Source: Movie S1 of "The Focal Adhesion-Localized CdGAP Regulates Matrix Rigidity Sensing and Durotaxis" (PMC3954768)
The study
The authors grow human U2OS osteosarcoma cells on fibronectin-coated silicone (PDMS) gels of different stiffness, reduce the protein cdGAP (a GTPase activating protein for Rac1 and Cdc42, found at focal adhesions) with siRNA, and compare cell shape, movement and adhesions.

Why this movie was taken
It is the control siRNA condition on the soft substrate (about 1 kPa), one of four movies covering control or cdGAP siRNA on soft or hard (about 1 MPa) PDMS. The cells received a non-specific siRNA. It is a single phase contrast view with no fluorescent marker. According to the methods, cells were plated for four hours before filming in serum-containing medium at 37°C with a 10X objective. One image every 10 min; the file has 72 frames, played at ten per second. The methods describe 16 h recordings, so this file may be only part of one. No clock or scale bar is visible in the first and last frames.

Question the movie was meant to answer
What shapes do control cells take on a soft substrate, and how do they move over time?

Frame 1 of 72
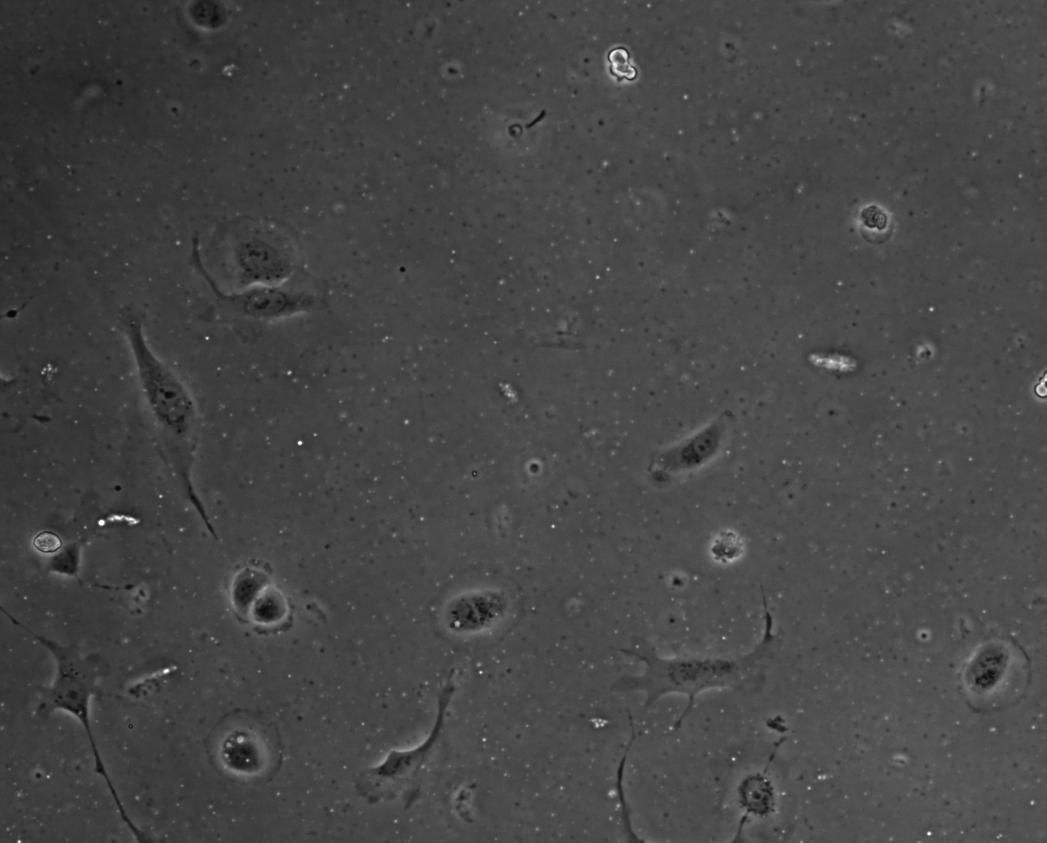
These are sparse U2OS osteosarcoma cells that must spread and crawl by gripping fibronectin on a gel of about 1 kPa. Integrins bind the fibronectin and link it, through focal adhesions, to actin. Rac1 and Cdc42 drive actin assembly at the leading edge, while myosin II pulls on the adhesions and retracts the rear. In other work, a compliant substrate yields under this pull, so adhesions tend to mature less and cells spread less. cdGAP switches Rac1 and Cdc42 off. The control siRNA should leave it in place, so this movie sets the baseline for shape and motility against which knockdown is compared.

About four hours after plating, the population has no common shape. Some cells are polarised spindles with long, thin processes, probably adherent tails or slender protrusions. Another holds several processes with concave edges between them, as expected when contractile cortex is strung between a few anchored points. Others are discoid, with a thin lamella ringing a thick cell body, so they have spread without choosing a front. Small, rounded, phase-bright cells are poorly attached, dividing or dying; one frame cannot say which. Two closely apposed cells may be recent daughters or simply neighbours. Direction and speed of movement are still unknown.

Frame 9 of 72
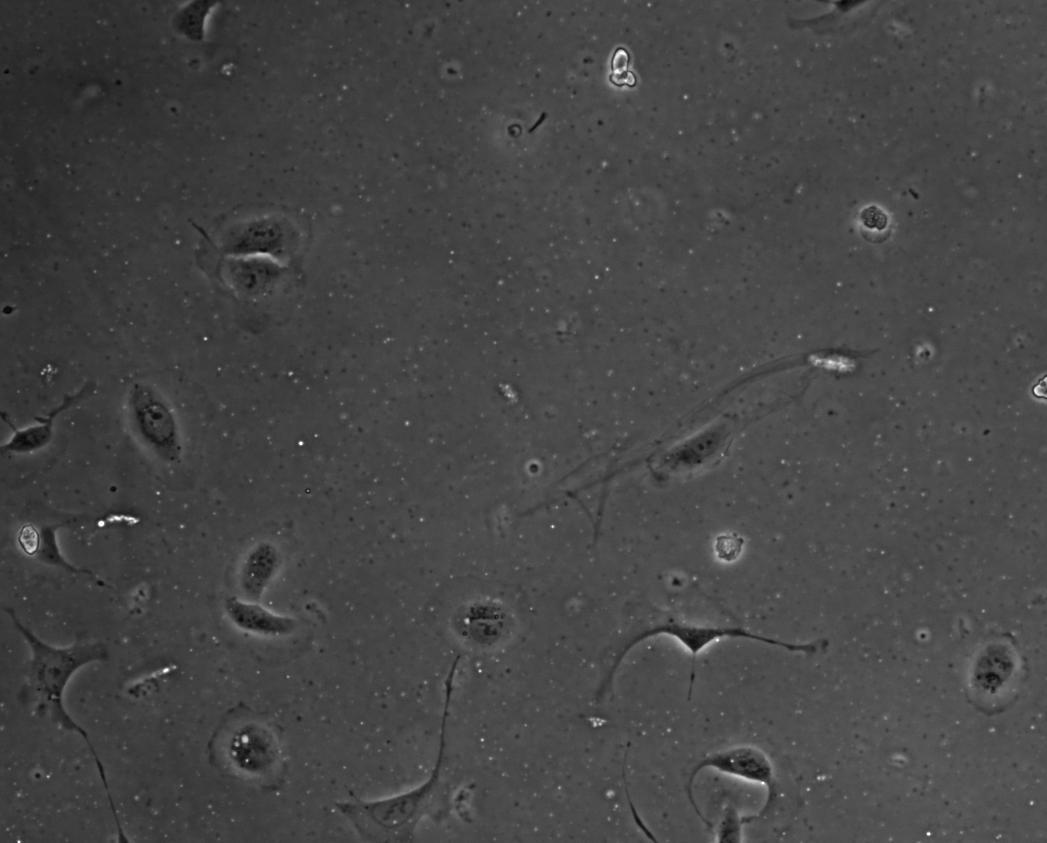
Over these 80 min the cells reshape far more than they travel, so the shapes seen at the start are passing states, not fixed types. The long spindle loses both tails within about 20 min (between frames 2 and 4) and becomes a compact oval, while its body barely shifts. So fast a collapse suggests that myosin II tension overcame the tip adhesions, although actin disassembly could contribute.

The multi-process cell draws its body into a narrow arc with taut concave edges, still anchored at its process tips, with a faint lamella along its convex side. Near the lower edge, a cell advances its broad front while its tail lengthens, so protrusion is outpacing rear release. The discoid cells, by contrast, stay put without polarising.

The lower apposed pair elongates and partly separates, which fits daughters respreading but does not prove division. The faint strands crossing the central cell drifted in and are not its protrusions.

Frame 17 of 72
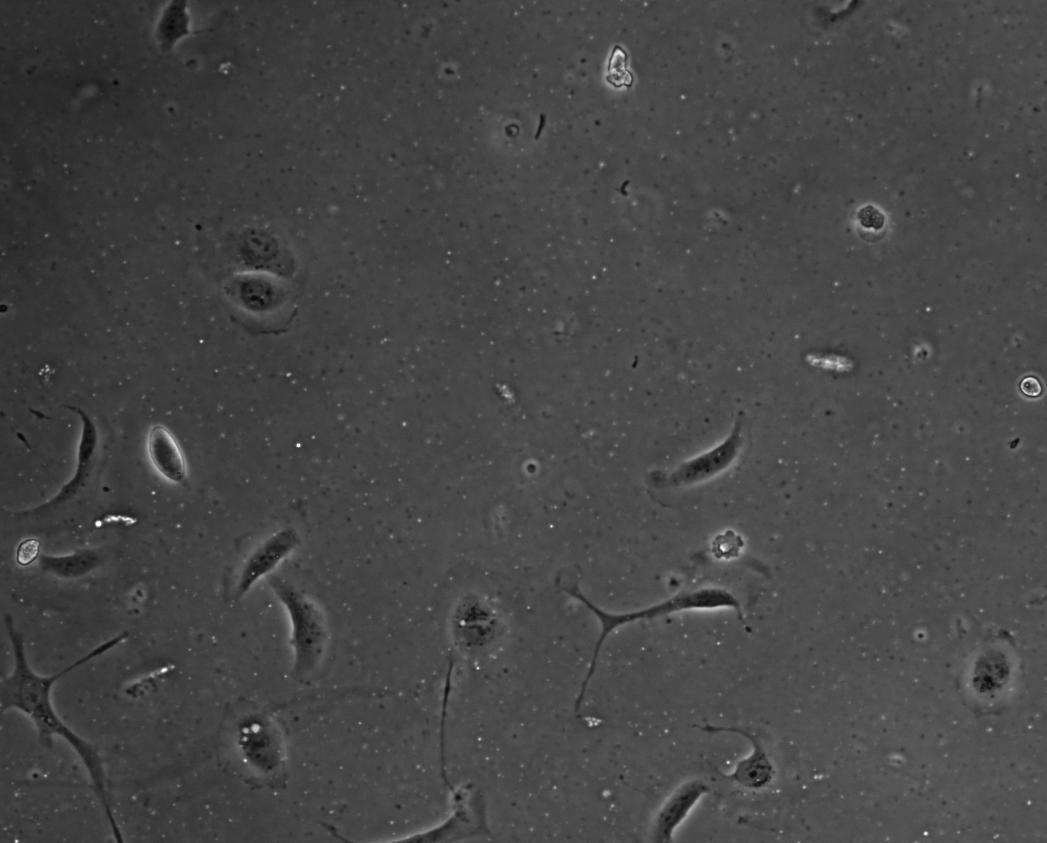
Release of old adhesions, rather than sustained travel, sets the pace here: cells hold a shape for tens of minutes, then lose one anchor quickly. The multi-process cell drops its short lower process and loses the opposite arm, which parts from the body at its base by frame 13; the stranded tip shrinks to a speck on the gel, so the arm gave way before its tip. The body is left at one end of a branched stalk. The cell at the left edge bows into a crescent, advancing on its convex side while a thread pinning its rear breaks and stays on the gel, so its rear probably tore rather than releasing cleanly.

The oval cell keeps its lamella through frame 16, then contracts into a phase-bright spindle within about 10 min. Cortical contraction with adhesion loss would explain this; mitotic rounding is possible but unproven.

Near the lower edge, the tail tip stays anchored while the tail thins, so rear release still lags. The lower pair elongates in differing directions but stays close, and the discoid cells barely move. The strands have drifted off the central cell, confirming they were not its protrusions.

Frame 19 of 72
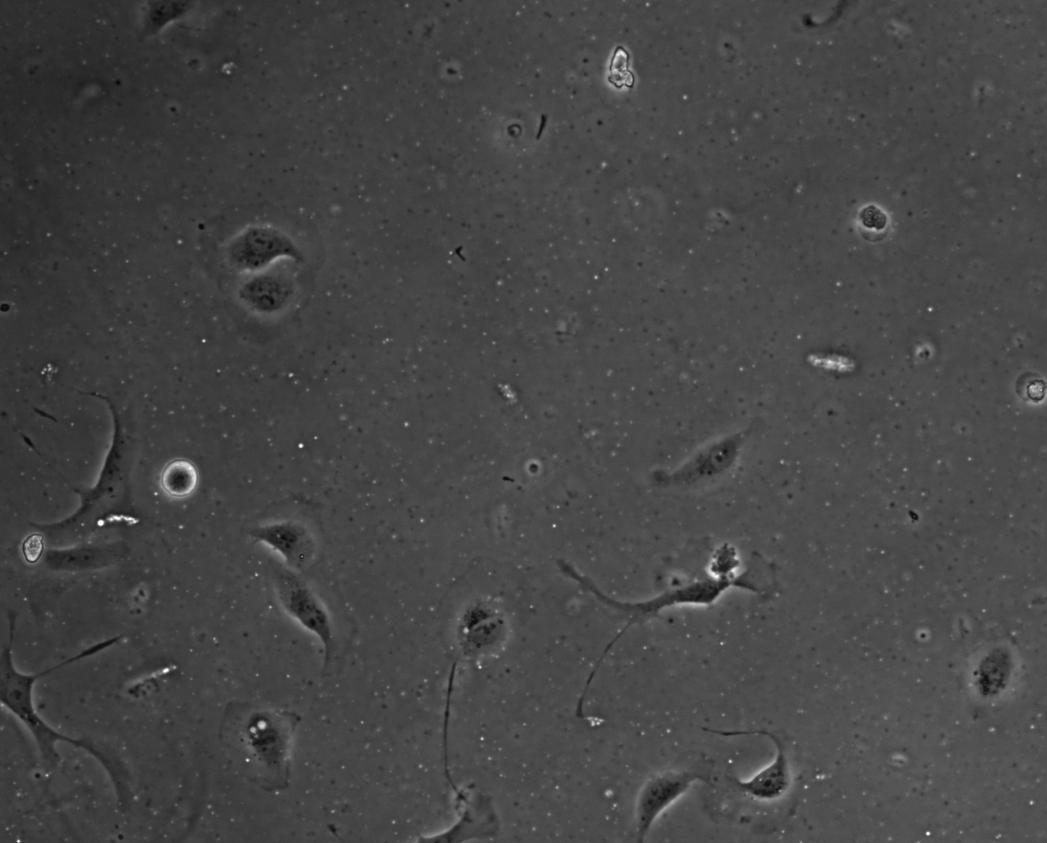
The oval cell has finished rounding: within 10 min its spindle becomes a smooth phase-bright sphere, and it stays spherical through frame 19. Mitotic entry is now the likelier reading, since dividing cells elsewhere loosen their adhesions and stiffen an actomyosin cortex, but only cleavage would prove it; simple detachment remains possible.

The crescent cell keeps travelling, broadening a thin lamella on its convex side as its concave rear moves farther from the abandoned fragments. Front protrusion and rear release are therefore coupled here, giving real displacement. The multi-process cell pushes its body end forward to touch the granular rounded cell, and its lamella now extends beyond it. Its branch point flattens while the lower arm thins to a thread still held at the tip, as expected if tension is drawing material forward against a persistent adhesion.

In the lower pair, the upper cell fans out and the lower tapers, so both repolarise within 20 min. The central discoid cell barely moves.

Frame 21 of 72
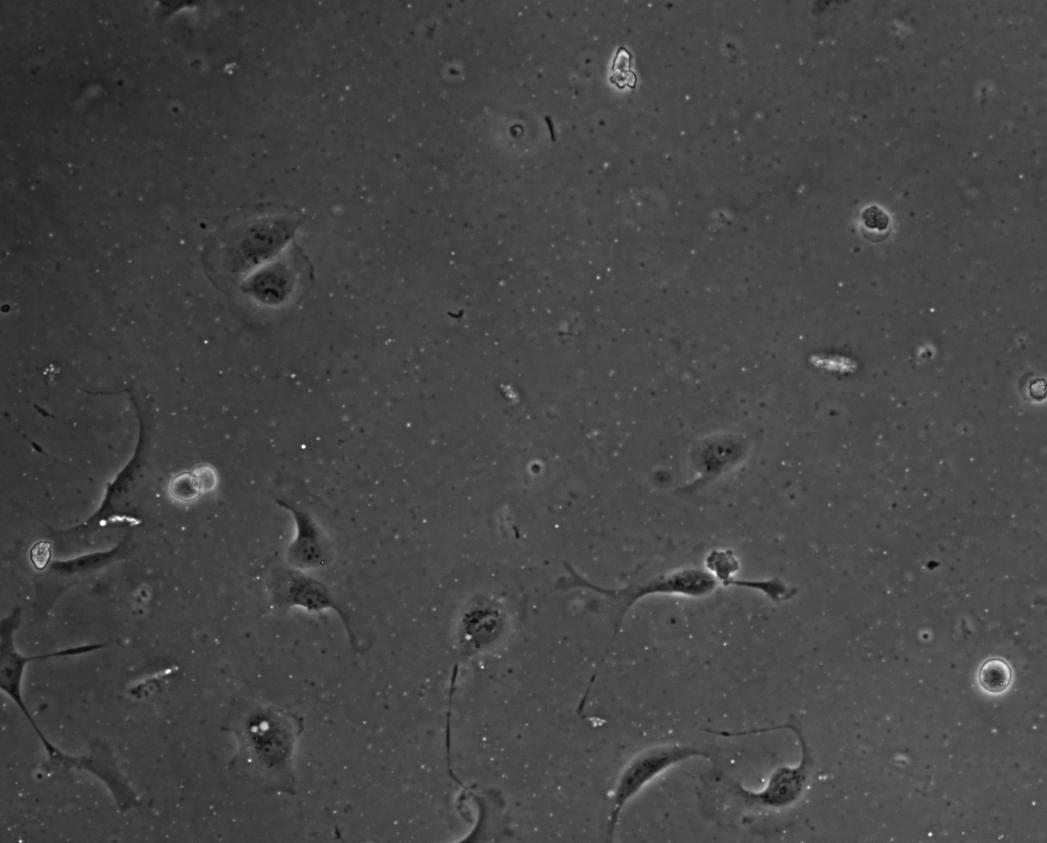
The oval cell was in mitosis, as suspected: its smooth sphere elongates by frame 20 and is pinched into two touching lobes by frame 21. An actomyosin ring presumably drives this cleavage, about 30 min after rounding was complete. Control cells on this soft gel can therefore round up and cleave. The discoid cell near the right edge now rounds into a phase-bright sphere within 10 min and stays round, so mitotic entry is likely there too, though not yet proven.

The multi-process cell condenses its broad lamella into a club joined to the body by a thin neck beside the granular cell. Its body lies behind that neck while the lower arm stays anchored, so tension is probably redistributing material between opposing adhesions, with little net travel. The branched cell at the left edge is stretched in a similar way: its nucleated body draws toward the edge while its lower lobe stays spread on the gel, and the bridge between them narrows.

The crescent cell still advances, keeping a trailing thread. In the upper pair, thin lamellae spread outward while the cells remain in contact, and the central spindle broadens as its tail withdraws.

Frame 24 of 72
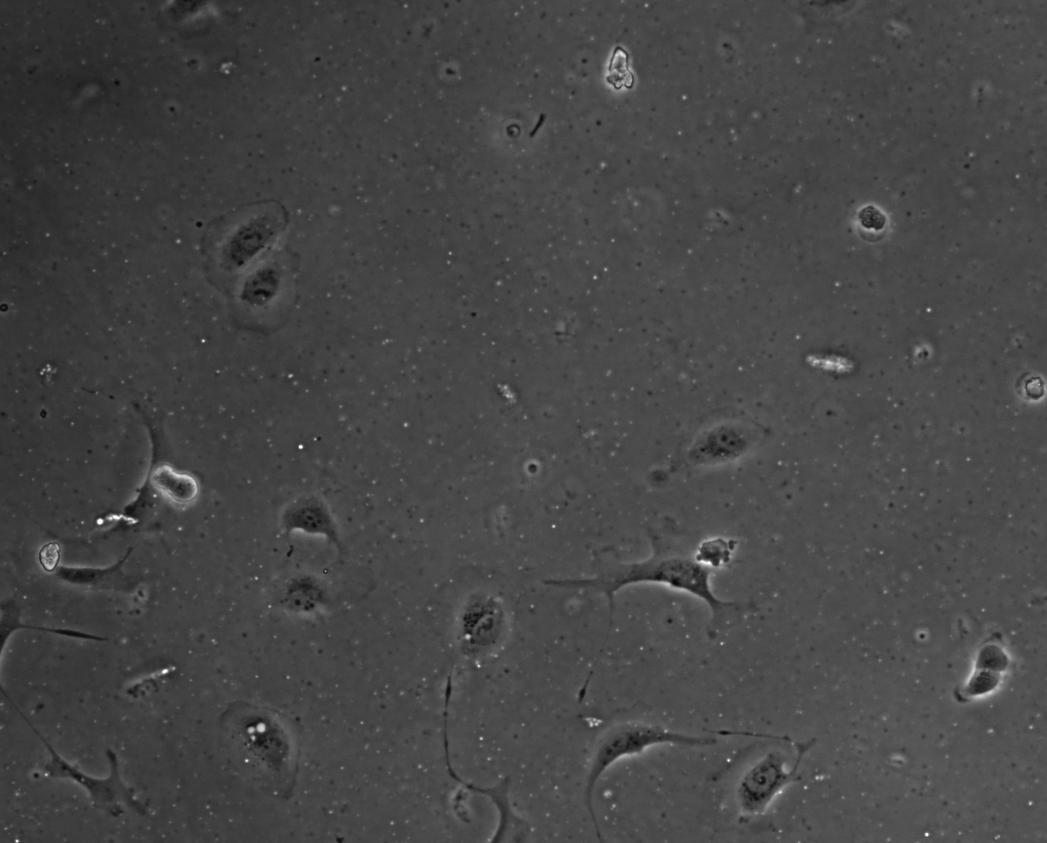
Division recurs, but the daughters recover adhesion at different speeds. The round cell near the right edge was also mitotic: it cleaves into two lobes by frame 22, and within another 20 min its daughters darken, flatten and extend short protrusions, so cortical tension is probably relaxing as integrin adhesions re-form. The earlier pair stays phase-bright, pivots and reaches the crescent cell, still weakly attached. Its cleft looks shallower by frame 24. The daughters may be pressed together or turned, but furrow regression cannot be excluded.

The multi-process cell resolves its tug-of-war by frame 23: its lower arm tears, leaving a fragment at the anchored tip, while the club is drawn in and the body broadens and sends out new processes. The arm broke before the tip adhesion let go.

In the lower pair, both cells retract their tails. The upper one pulls back from its neighbour with a concave edge, opening a gap, possibly a contact-inhibition response.

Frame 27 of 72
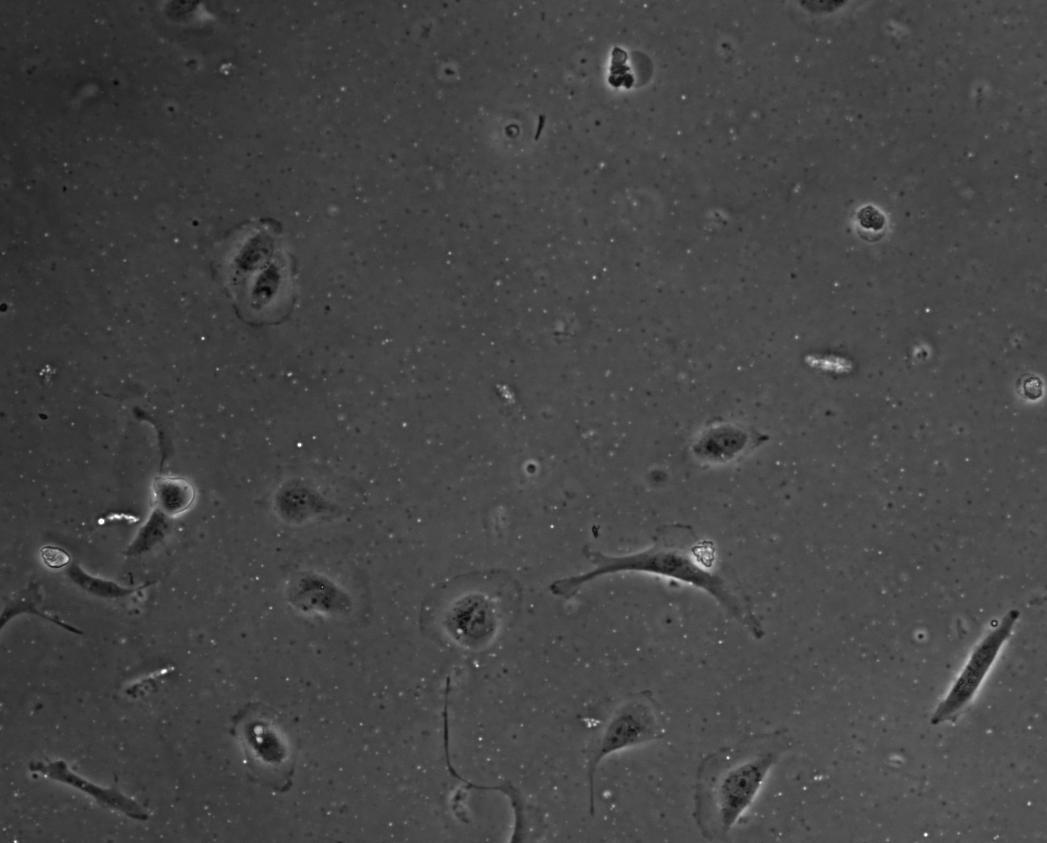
Both recently cleaved pairs lose the visible line between their lobes. The right-edge lobes lose their boundary by frame 25 and become one smooth spindle by frame 26; the pair on the crescent cell closes from a pear shape into a single rounded body. Overlapping daughters and furrow regression would look alike here without a nuclear or membrane marker. Regression deserves attention: about 23% of mitotic dermal fibroblasts became binucleate on a 1.6 kPa fibronectin gel, though this depends on cell type [PMC4571092].

The branched cell at the left edge tears in two. The bridge from its nucleated body to its spread lower lobe parts between frames 25 and 26, and the lobe, with no nucleus visible, narrows into a rod that stays anchored at both ends, probably a cytoplasmic fragment.

The multi-process cell consolidates its branches into a taut arc with two thick arms. Its granular neighbour keeps changing its lobes, suggesting apoptotic blebbing, and a phase-bright cell near the top abruptly darkens and swells a smooth blister by frame 26, probably as its membrane fails.

The lower neighbours retract their facing processes and then broaden lamellae, while the central discoid cell spreads a wide lamella without choosing a front.

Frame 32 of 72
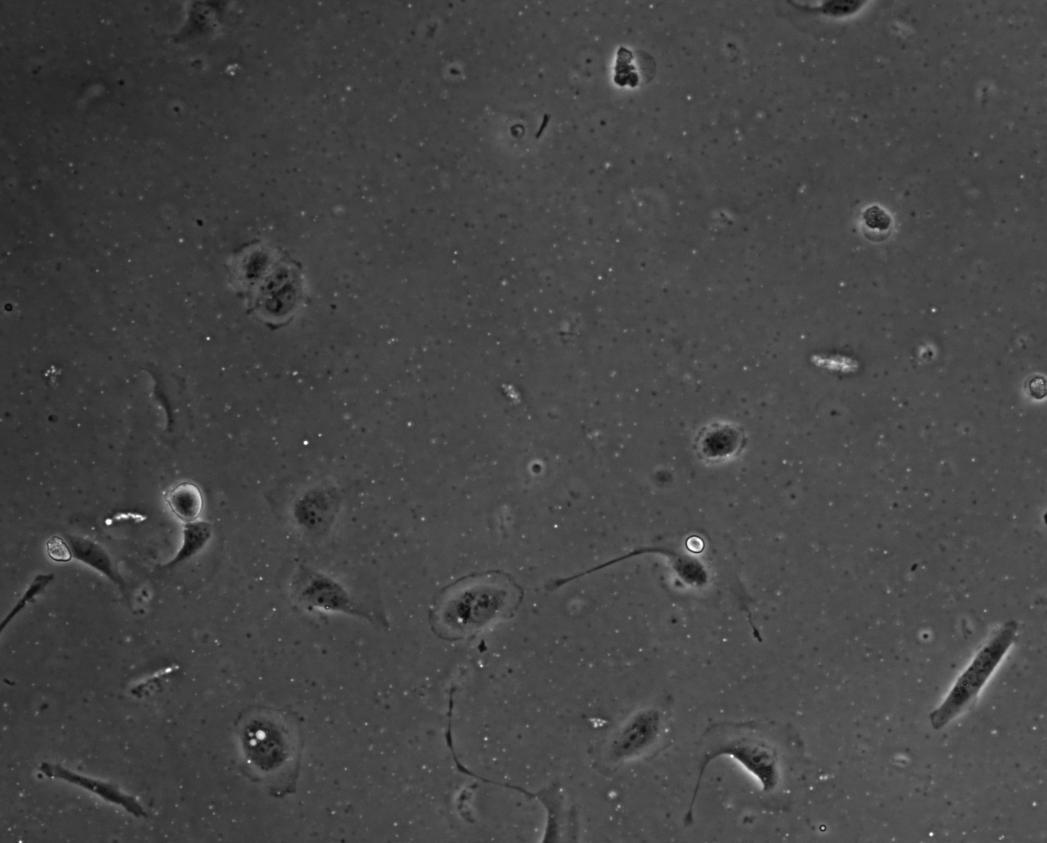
Tension again outpaces adhesion in the multi-process cell. Its two thick arms thin over about 40 min, then by frame 32 the body has drawn into a compact mass on one long stalk, leaving the other arm as a faint strand with a still-anchored tip. As before, the process seems to give way before its grip. The granular neighbour shrinks to a smooth, phase-bright body, consistent with late apoptosis.

In the upper pair, contact gives way to overlap: the gap between the cells closes by frame 29, and by frame 31 a rounded cell body lies partly across its flatter neighbour, so contact no longer stops one cell spreading over the other.

The right-hand lower cell repolarises: its lamella shifts from one flank to the opposite side, while a taut concave rear and long tail form behind it. Its neighbour instead loses its tail and spreads into an oval, so neighbouring cells gain and lose polarity independently. The left-centre cell also elongates, whereas the former spindle near centre right rounds, perhaps by adhesion loss.

Neither post-division body separates again within 50 min: one stays spherical, the other a single spindle. One outline does not tell furrow regression from tightly overlapping daughters.

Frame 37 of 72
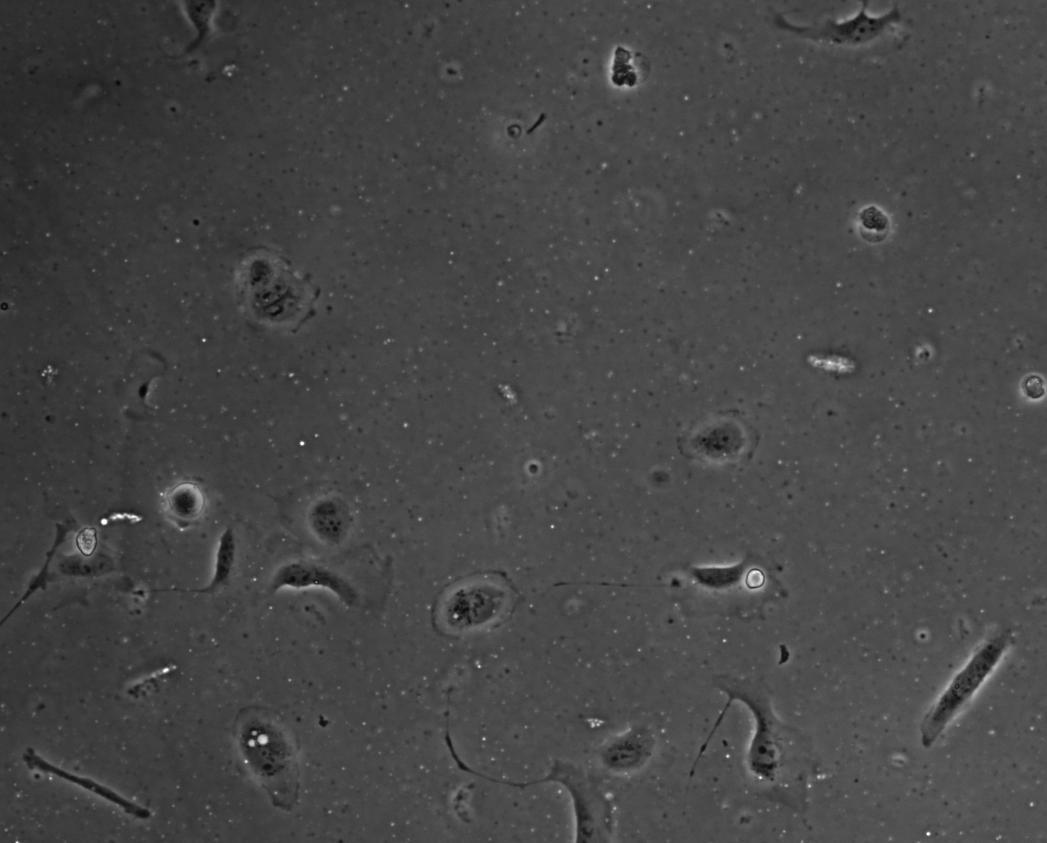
The multi-process cell reverses its polarity, so retraction here can be a prelude to a new front. The strand I described as giving way was still connected: its anchored tip broadens by frame 33 and a ragged lamella spreads there by frame 34, extending below the body by frame 35. Surviving adhesions probably seeded local Rac1-driven actin assembly. The opposite stalk then thins to a thread, and the body bows concave away from the lamella, carrying the apoptotic remnant along.

The right-hand lower cell turns its front in the same way, swinging its lamella further round while its tail thins and beads. The left-centre cell also trades its tail for a broad lamella opposite a concave rear.

The upper pair draws together until by frame 37 two dark cell bodies lie inside what looks like one outline.

The former spindle near centre right respreads a lamella all around, so its rounding was reversible adhesion loss. The crescent cell leaves the spherical post-division body, which stays put with a thin rim appearing, suggesting its own weak attachment. The right-edge spindle keeps its shape, with no visible partition.

